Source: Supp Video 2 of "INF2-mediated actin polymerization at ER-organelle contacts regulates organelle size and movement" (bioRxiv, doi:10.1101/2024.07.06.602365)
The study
The authors use live Airyscan confocal imaging of cultured human U2OS cells to ask whether actin associated with the endoplasmic reticulum (ER) has a role in the shape, division and movement of mitochondria, endosomes and lysosomes.

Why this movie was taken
It is the lysosome example in a set of three, one per organelle. No drug treatment or knockout is described for it. Cells express LAMP1-mCherry (lysosomes, magenta), AC-ER GFP (an actin nanobody anchored to the ER membrane, used to report ER-associated actin; the probe is targeted to the whole ER, yellow) and BFP-KDEL (general ER marker, cyan). Top row, left to right: lysosomes, AC-ER and ER in grayscale, then the merge of all three. Bottom row: lysosomes + ER, lysosomes + AC-ER, AC-ER + ER, then a black panel with the clock. White arrowheads mark the site of interest. The printed clock runs from 0 to 54.12 s. Scale bar 1 µm.

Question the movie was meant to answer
What happens to the lysosome at the arrowhead over time, and how do the AC-ER and general ER signals at that site behave and compare with each other?

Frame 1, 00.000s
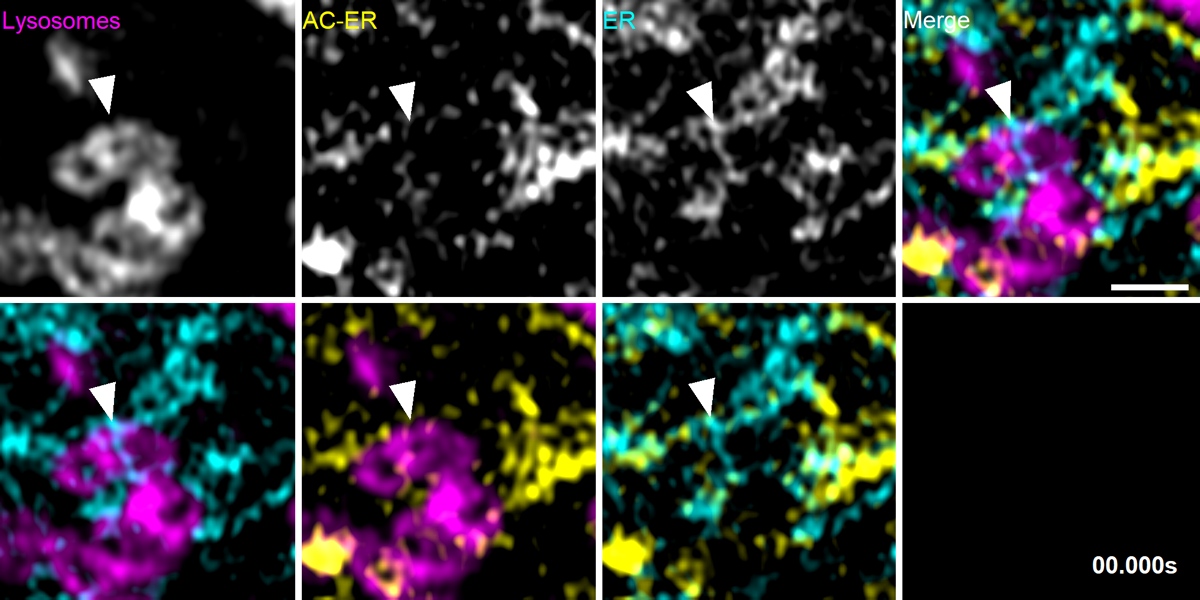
Lysosomes are acidic degradative organelles bounded by a LAMP1-rich membrane. They fuse, tubulate and divide while staying in close contact with the ER, a continuous network of tubules and sheets. In other work, ER tubules cross endosomes and mitochondria where they constrict and divide, and actin polymerised at such sites is thought to help deform the membrane. Here BFP-KDEL fills the ER lumen, while AC-ER places an actin-binding nanobody across the ER membrane. Local AC-ER enrichment beyond what the ER marker shows would therefore suggest ER-bound actin, whereas matching signals could simply reflect more ER. The movie asks whether either gathers where a lysosome changes shape.

At the start, the marked lysosome is still joined to its neighbours in a curved cluster. LAMP1 outlines two adjoining lobes with dimmer interiors, which could be one lobed lysosome or two pressed together. An ER tubule already reaches the arrowhead and runs between these lobes, so the ER is in place before any visible separation. AC-ER is only faint and punctate there, yet strong in the ER beside the cluster, so the probe is unevenly distributed and ER presence alone does not predict it. Overlap at this resolution shows proximity, not proven contact.

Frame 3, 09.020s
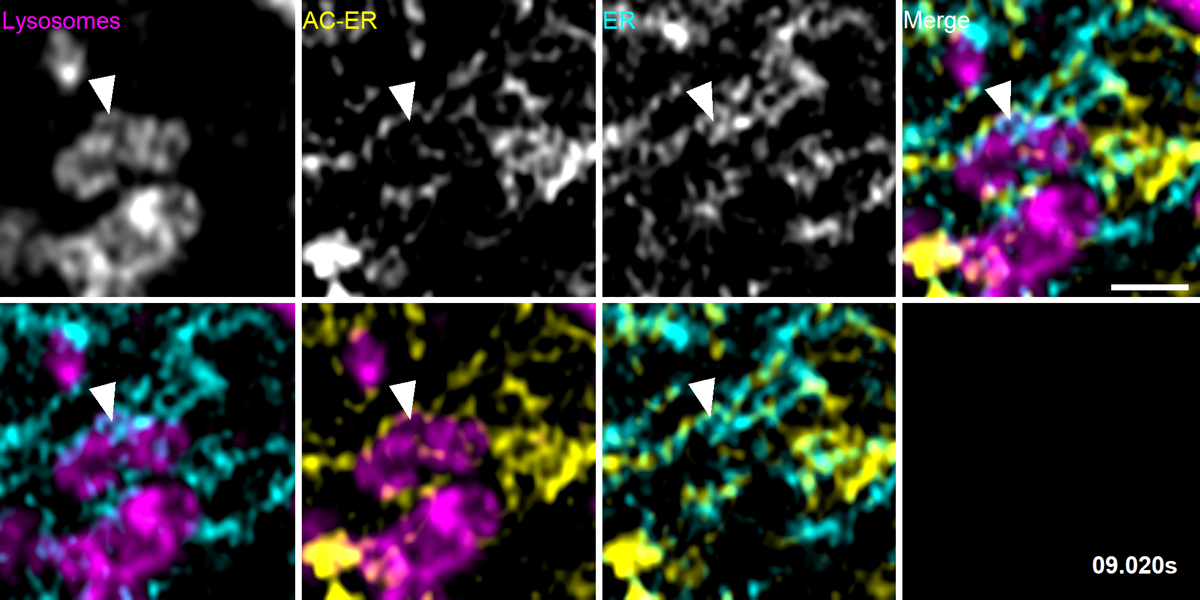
The marked two-lobed lysosome comes away from the bright lysosome below it, and a narrow LAMP1-free gap opens where their membranes had touched. Nothing here distinguishes scission of a shared membrane from two touching organelles sliding apart, which the cell's motors could do within seconds. At the arrowhead itself division has not happened: LAMP1 still bridges the two lobes, although their outline is more uneven and the ring-like rims have become patchier, perhaps through tilting or a shift in focus.

The ER remodels around them. The tubule that ran down between the lobes is less distinct, while ER persists along the upper edge at the arrowhead and in patches within the new gap. AC-ER rises over the lobe junction near 4.5 s but is weaker there by 9 s, with short segments now lower on the lobes and in the gap. This probe signal is therefore not yet a stable enrichment, and flicker or ER movement could explain it as well as brief actin assembly.

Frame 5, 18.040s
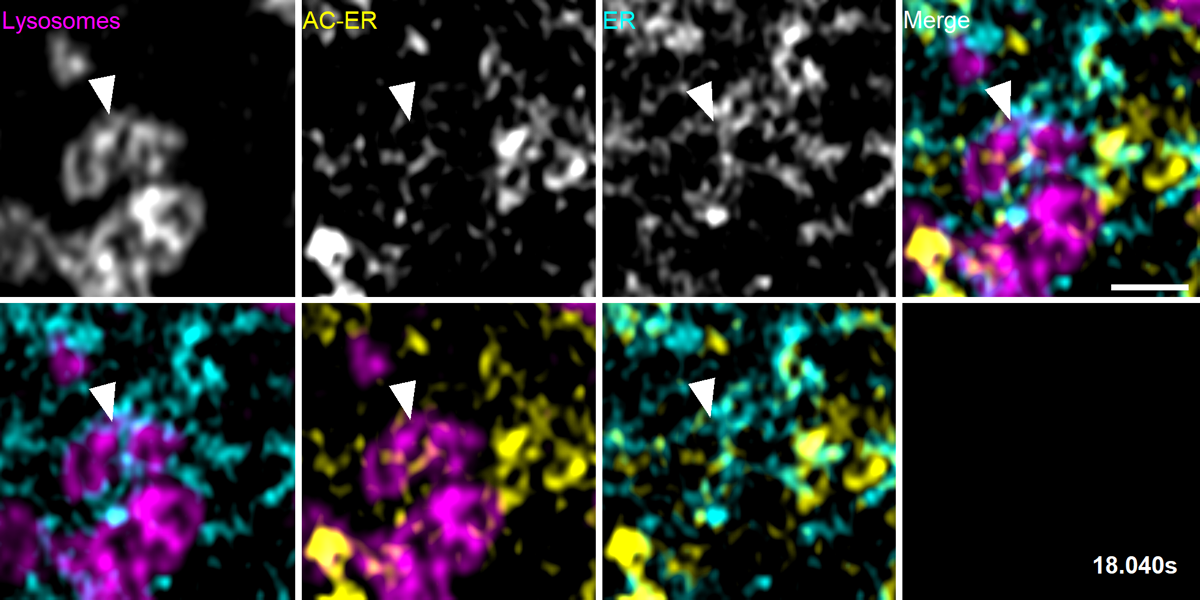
The marked lysosome's two lobes become better outlined while staying joined. The left one shows as a narrow upright ring and a dark cleft reaches up beside it, yet the LAMP1 bridge beneath the arrowhead is no dimmer at 18 s than at 9 s. The link has not measurably thinned, so this is reshaping rather than progress toward scission. A tilt of two pressed-together organelles could look the same.

The ER reorganises along the same line. At 13.5 s it mainly skirts the upper edge and slants over the right lobe; by 18 s a broken ER strand runs down from the arrowhead between the lobes, toward a bright ER spot in the gap below. AC-ER forms short segments deeper between the lobes but stays weak at the arrowhead, where ER is strong, and nearly absent from that bright spot. The probe thus does not simply track ER amount, though neither this mismatch nor its brief segments prove local actin assembly.

The right lobe regains LAMP1 contact with the lower lysosome by 13.5 s, and by 18 s the contact is about as strong as before the gap opened. The loss at 9 s was therefore transient, which argues against scission there and fits neighbours shifting against each other.

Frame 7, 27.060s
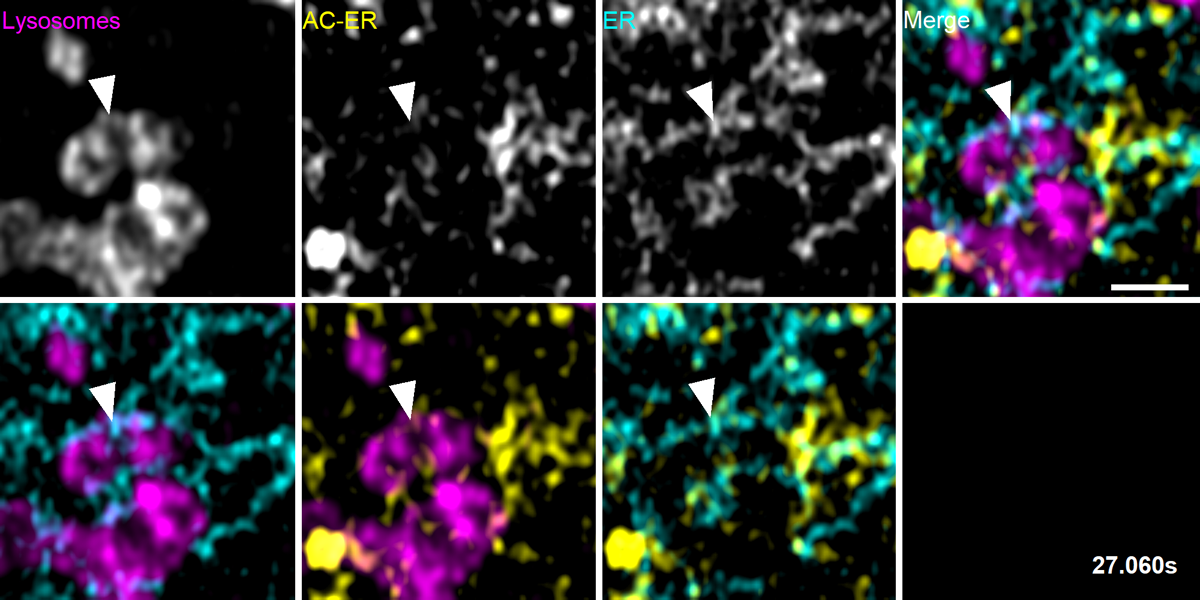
The two lobes of the marked lysosome are now more clearly separate bodies. At 22.5 s the LAMP1 bridge beneath the arrowhead dims almost to a gap, and the right lobe also loses contact with the lower lysosome. By 27 s both contacts are back: the left lobe has rounded from a narrow upright ring into an open one, the right lobe shows its own rim, and the two meet at a narrow junction near the top. This fits constriction late in division, but also two already separate lysosomes pressing together again. The brief gap did not hold, so scission is unproven.

ER lines the seam between the lobes throughout, at 27 s most strongly near the arrowhead and more weakly deeper down, while the bright ER spot below gives way to a small patch in the cleft. AC-ER behaves differently. At 22.5 s it is almost absent from the seam, although a thin strand follows the left lobe's inner edge to a brighter segment near the cleft. By 27 s it occupies the deeper part of the seam but is still weak at the arrowhead. This rise is not matched by the ER marker, which falls slightly. ER-bound actin is one explanation; movement of a probe-rich tubule into the seam is another.

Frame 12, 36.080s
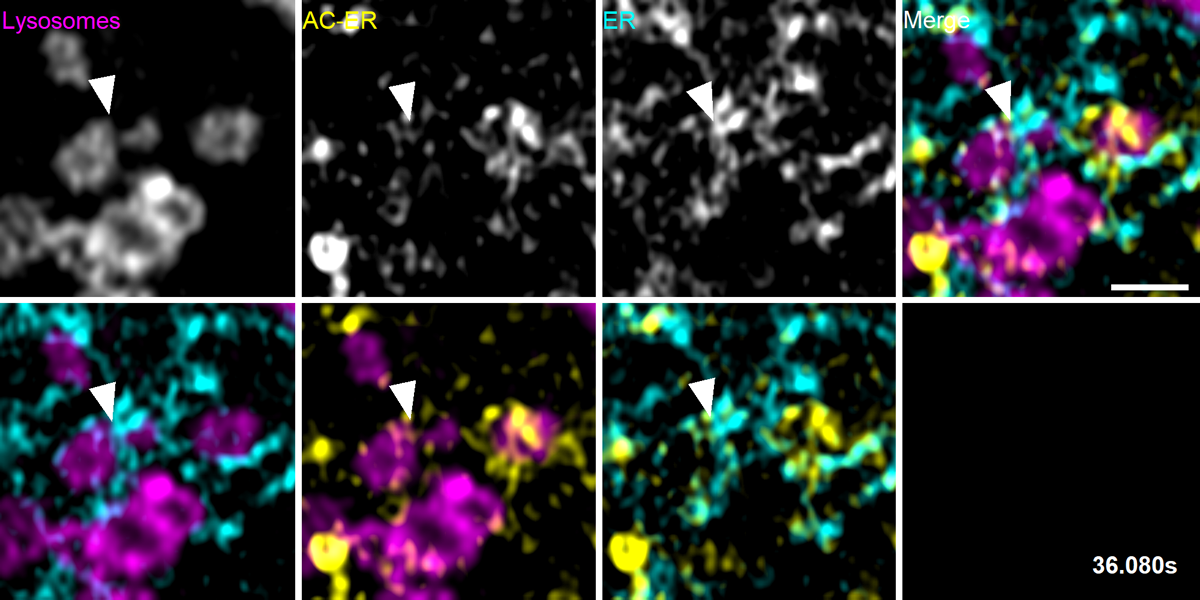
The marked lysosome's two lobes come apart in the last 4.5 s of this interval. At 31.6 s LAMP1 still joins them near the top, and the right lobe is broadly attached to the bright lysosome below. By 36 s the left lobe is a rounded body, a small LAMP1 remnant sits beside it across a gap holding only faint LAMP1 signal, and another lysosome lies about 1 µm beyond the remnant. That lysosome and the remnant together carry about as much LAMP1 signal as the right lobe did at 22.5 s, roughly four-fifths of it in the distant body. It is therefore most likely the bulk of the right lobe, moved about 1 µm at 0.2 µm/s or more, easily within reach of microtubule motors. Its path was not recorded, and separation of two organelles that were only touching remains possible.

At 31.6 s an AC-ER strand runs from the arrowhead down between the lobes. AC-ER in the seam is at its highest since the start, while ER there has fallen to its lowest and is brightest along the upper edge. Just before separation the probe thus gains relative to ER, as local actin would predict, but it stays dimmer than in many other parts of the ER. At 36 s the relation reverses: ER brightens strongly at the arrowhead and fills the new gap, with fainter AC-ER lining the left body. AC-ER is also strong over the displaced lysosome, where ER marker is low, but probe-rich ER already occupied that place.

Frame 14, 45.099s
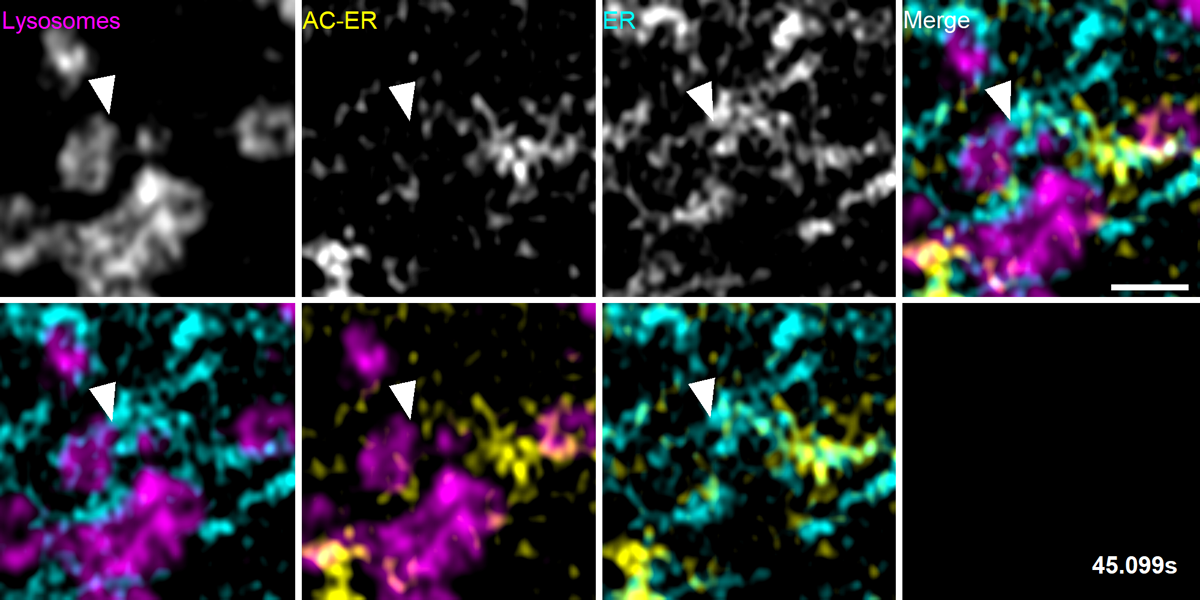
The separated lysosomes stay apart, so the split now looks durable rather than a brief loss of contact. The left body is an upright oval, and the small LAMP1 remnant persists across the gap, which is almost free of LAMP1 at 40.6 s. The displaced lysosome moves about another 0.5 µm away in 9 s, reaching the edge of the recorded field. That is slow for a continuous motor run and fits stop-and-go or tethered transport. Persistence makes division more plausible, but the starting shape still allows two organelles that were only touching.

ER remains at the arrowhead and branches through the gap, so it marks this site before, during and after separation. AC-ER under the arrowhead reaches its highest level at 40.6 s, after the lobes have parted, over ER that is also at its densest, then falls to near absence by 45 s while ER stays. This late peak cannot have caused the split and could largely reflect more ER. Farther away, a bright AC-ER spot lies between the remnant and the departing lysosome at 40.6 s, and by 45 s probe-rich ER forms a branched patch behind that lysosome, overlapping only its near side. Much of that signal thus seems to belong to the local ER rather than travel with the lysosome; whether actin there pulls or pushes is untested.

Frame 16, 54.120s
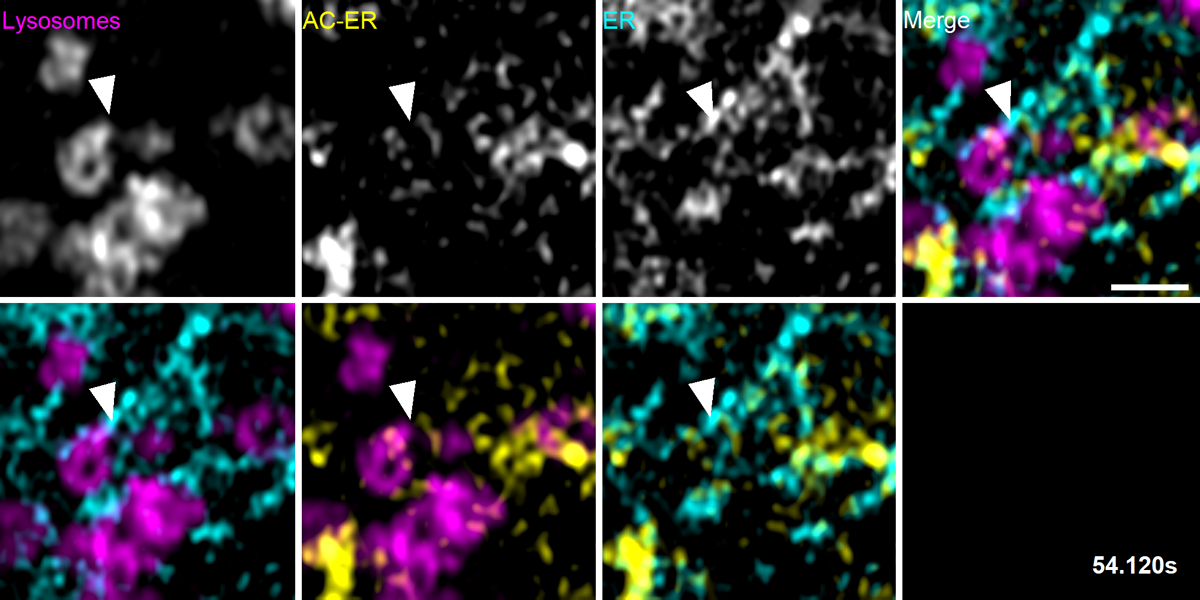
The products of the separation remain distinct. The left body opens from an oval into a clear LAMP1 ring by 54 s, probably by relaxing or tilting in focus. The small LAMP1 remnant persists across the gap, with at most a faint LAMP1 extension between them. The distant lysosome shifts about 0.2 µm farther out by 49.6 s, partly beyond the recorded field, and is back near its 45 s position by 54 s. This short out-and-back movement, with little net travel, fits tethering or opposing motors better than continued export from the site.

ER still meets the arrowhead, but its signal in the gap thins into a strand leading away from the left body. AC-ER returns modestly, with a short segment low in the gap at 49.6 s and small spots on the left body's inner rim at 54 s, without building up at the arrowhead. Beside the distant lysosome an AC-ER spot brightens at 54 s with no matching ER increase; this could be ER-bound actin or clustered probe.

Overall, ER lines this site nearly throughout, whereas AC-ER is intermittent, with one modest rise relative to ER just before separation and another, alongside dense ER, after it. The movie supports lysosome separation, probably division, at an ER-associated site, but does not show that actin drives it.

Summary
Lysosomes continually fuse, divide and move along microtubules while touching the ER, whose contacts promote fission of endosomes in published work (PMC5412567, PMC9274145). Here the marked two-lobed lysosome begins joined, with an ER tubule already running between its lobes (0 s). Its contact with the lower lysosome is lost at 9 s, restored by 13.5 to 18 s, lost again at 22.5 s and broad at 31.6 s, so neighbours repeatedly part and touch. The lobes are better outlined by 18 s, but their LAMP1 bridge does not thin until 22.5 s, when it nearly vanishes; it is back at a narrow upper junction at 27 and 31.6 s. By 36 s they are apart: a rounded body stays, a small LAMP1 remnant sits across the gap, and another lysosome, most likely the bulk of the right lobe, lies about 1 µm beyond it. It moves roughly another 0.5 µm by 45 s, then shifts out and back with little net travel. All three bodies remain separate to 54 s. ER keeps remodelling at the site throughout, while AC-ER there comes and goes.

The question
Partly answered. The lysosome at the arrowhead separates between 31.6 and 36 s and stays separated to 54 s. The remnant and distant body together match the right lobe's LAMP1 signal to about 5%, so they most likely derive from it. Division is likely, but two touching lysosomes parting is not excluded, because the lobes could already be distinct at 0 s and earlier near-gaps closed again. ER signal lines the seam before, during and after separation, usually more strongly than most of the surrounding field. AC-ER is weaker and intermittent: it rises near 4.5 s, forms short segments at 18 s and is almost absent from the seam at 22.5 s. It then climbs through 27 s to a strand at 31.6 s, its highest level before the split, while ER in the seam declines. This is a modest probe gain relative to ER at the expected moment, but it comes from one event and is not exceptional for the field. A second peak at 40.6 s follows the split and coincides with dense ER; by 45 s AC-ER is nearly absent from the arrowhead. The signals overlap only partly, and no causal role for actin is shown.

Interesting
First, a small LAMP1 body remains between the main products from 36 to 54 s. With the distant body it accounts for the right lobe's signal, about one-fifth of it in the remnant, which suggests a fragment left by uneven or two-step division; a separate small lysosome hidden in the lobe is the alternative. Confidence is high that it persists, moderate about its origin. Faster volumetric imaging with photoconverted LAMP1 and a luminal dextran would test this.

Second, probe-rich ER lies beside the cluster from 0 s. The departing lysosome first appears within it at 36 s, where AC-ER is strong but ER marker low, and later lies on its far side, with a bright AC-ER spot alongside at 54 s. This ER could tether or guide lysosomes; chance proximity is equally plausible. Many tracked events, with Arp2/3, formin or microtubule inhibition, could distinguish these.

Third, a very bright AC-ER body near the lower lysosomes contains less KDEL signal than the average field until 49.6 s and changes shape throughout. It could be an actin-rich patch, lumen-poor ER or accumulated probe. Confidence in the mismatch is high, in its cause low. An ER-membrane marker lacking the nanobody, plus phalloidin, would help.

